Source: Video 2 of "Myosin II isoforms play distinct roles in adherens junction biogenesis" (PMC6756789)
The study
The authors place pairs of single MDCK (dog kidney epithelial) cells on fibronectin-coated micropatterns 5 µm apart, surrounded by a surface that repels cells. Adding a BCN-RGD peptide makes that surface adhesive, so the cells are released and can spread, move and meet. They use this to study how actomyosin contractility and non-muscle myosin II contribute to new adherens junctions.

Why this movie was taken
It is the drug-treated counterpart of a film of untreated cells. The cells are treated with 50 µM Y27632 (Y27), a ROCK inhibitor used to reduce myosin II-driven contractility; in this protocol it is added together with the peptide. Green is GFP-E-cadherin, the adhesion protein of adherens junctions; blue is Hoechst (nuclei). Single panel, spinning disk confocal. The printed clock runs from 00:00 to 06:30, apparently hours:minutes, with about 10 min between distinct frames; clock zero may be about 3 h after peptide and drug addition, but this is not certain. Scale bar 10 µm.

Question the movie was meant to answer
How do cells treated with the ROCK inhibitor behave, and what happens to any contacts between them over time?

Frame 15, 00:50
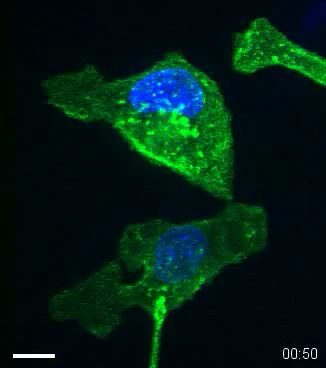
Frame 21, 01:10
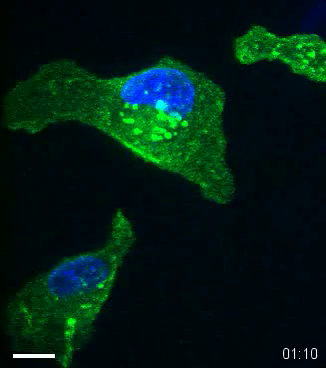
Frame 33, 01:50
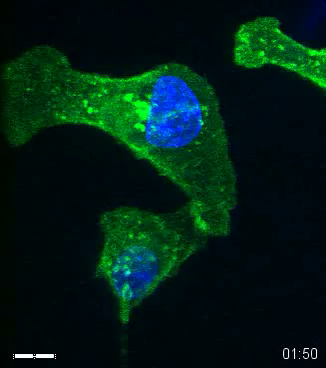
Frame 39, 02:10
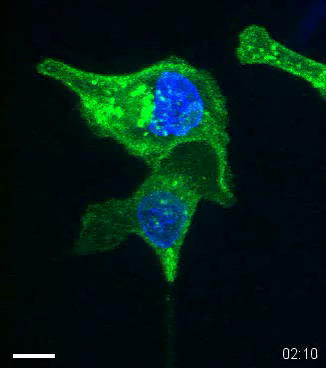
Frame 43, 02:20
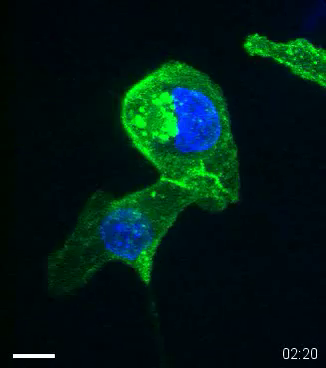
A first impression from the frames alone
Arm and tail collapses recur at roughly 90-110 minute intervals, then faster once the cell leaves. The cell's longest process collapses at about 00:30-00:40, 02:00-02:20, 03:30-03:50, 05:20-05:40 and 06:20-06:30. The first four are spaced about 90-110 minutes apart and the last about 50. In between, the process spreads, thins to a neck and lets go. This resembles a relaxation oscillator, in which protrusion loads an adhesion until it slips, and the rhythm would be set by extension speed and adhesion strength. Five events in one cell cannot prove periodicity, and the last two are tail rather than side-arm events.

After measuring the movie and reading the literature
Drug-treated cell repeatedly loses its long arms
One kidney cell treated with a ROCK inhibitor lost its left arm four times and its tail twice in 6.5 hours; the apparent 90-110 minute rhythm leaves out one of those losses and is matched by a simple model with regrowth but no clock.

Not run, because the films cannot provide it: adhesion strength, force, drug dose and many isolated cells. The cause of the collapses is therefore untested, and everything below concerns one cell.

Myosin pulling normally keeps a cell's edge compact and draws in its tail. With ROCK inhibited, this MDCK cell grows long arms ending in flat lamellipodia. The first reader saw the arms collapse repeatedly and proposed a clock.

All five named collapses are real. The left arm shortens from 40 to 26 µm by 00:40, 41 to 20 µm by 02:20 and 46 to 37 µm by 03:50; a tail lets go at 05:20-05:40 and again at 06:20-06:30. Threshold hardly matters. Regrowth takes about 40 min, the fastest loss 10 min, and a thin neck often comes first.

The rhythm is weaker. A further left-arm collapse at 04:20, 15 µm deep, was left out. Counting it changes 100, 90, 110 min into 100, 90, 30, 80. The fourth interval joins two structures, and the speed-up is a single interval as the cell exits. The arm tip touches the frame edge in 12 of 24 images to 03:50.

Some results favour the reader. Autocorrelation peaks at 100 min, and noise without regrowth rarely matches it for the longest process (p about 0.01) or left tip (0.02-0.03); thirty more minutes weaken this to p 0.12-0.20. A model with regrowth but no clock, however, matches the peak in 17-44% of runs for the left arm and 9-22% for the longest process. So a spacing exists, but regrowth alone can give it. The neighbour's arm has minima about 190 min apart.

Contact with the neighbour begins at 00:20 and 01:50, before two losses, but only 2 of 4 left-arm losses start in visible contact, no more than chance (p 0.59). Left and down arms do not alternate.

Control Video 1 has no large collapse (two cells); the control panel of Video 3 has three on interior cells. NMIIA-depleted cells in one field gain and lose arms irregularly. A link to low contractility is consistent but rests on single fields.

The paper shows this cell to 3 h in Fig. 1g and reports short-lived contacts, with no arm measure found. PMC5436877 already describes random and oscillating lamellipodia and an adhesion-based relaxation oscillator, and there ROCK inhibition lowers the oscillating fraction. What is left is a new case of a known kind.

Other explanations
1. Relaxation oscillator, arm loads an adhesion until it slips (about 15%). For: slow growth, fast loss, a neck, 100 min peak, AR1 null rejected for some measures. Against: omitted 30 min interval, clock-free regrowth gives the same peak, about 190 min in the neighbour. The tests it needs (adhesion strength, many isolated cells) cannot be run here.
2. Contact with the neighbour times the collapses (about 15%). For: contacts start 00:20 and 01:50, 90 min apart, and the arm shortens 10-20 min later in both. Against: only 2 of 4 left-arm collapses begin during visible contact, circular-shift p 0.59. Contact outside the frame at 03:40-04:20 cannot be excluded.
3. Apparent rhythm is only event selection and edge clipping (about 10%). For: edge contact in 12 of 24 images. Against: clipped surrogates still give p 0.013-0.055 in some measures. The collapses themselves are not an artefact.
4. Seesaw of left and down arms: not supported; Spearman rho -0.15 (p 0.42) for length and 0.08 (p 0.69) for change. Phototoxicity: not testable.

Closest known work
Nearest: PMC5436877 (opened, passages). Melanoma cells on fibronectin posts show persistent, oscillatory or random lamellipodia, the random class continually extending and retracting; a relaxation-oscillator model couples adhesion signalling to Rac/Rho. Same: the proposed mechanism and the random class. Differs: cell type, surface, antiphase pairs; it reports that ROCK inhibition lowers the oscillatory fraction, against an oscillator here. 
PMC12757058 (opened, passages): stick-slip endothelial cells and macrophages on hexagonal networks with seesaw oscillation of competing arms. Differs: no seesaw found here.
PMC7153896 (opened, passages): quasi-periodic migration on microlanes with stochastic reorientation time. Differs: whole-cell motion, MDA-MB-231. 
Abstracts only, not opened: PMC8942371, PMC4766498 (Y27632 and fibroblast edge dynamics), PMC4848558 (Rho loss and tail retraction).
Left as new: only the description of arm losses in one Y27-treated MDCK cell.

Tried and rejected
Antiphase of left and down arms: no correlation. Contact timing: 2 of 4, p 0.59. Shared period with the neighbour: no. Interval test for the reader's three intervals: CV <= 0.083 in 0.9% of memoryless series, 2.6% with 30 min and 10.7% with 60 min regrowth; this favours regularity but depends on omitting 04:20. Video 3 automatic counts (14 control, 56 NMIIA KD, 45 NMIIB KD) include whole-cell movement, field-edge cells and mask noise and are not used as rates; Video 2's 16 flagged events include the other cell and edges. My first report said the 3% AR1 result was the only support for a clock and that control events were mostly at edges; a check found further support and a check shows 3 interior control events.

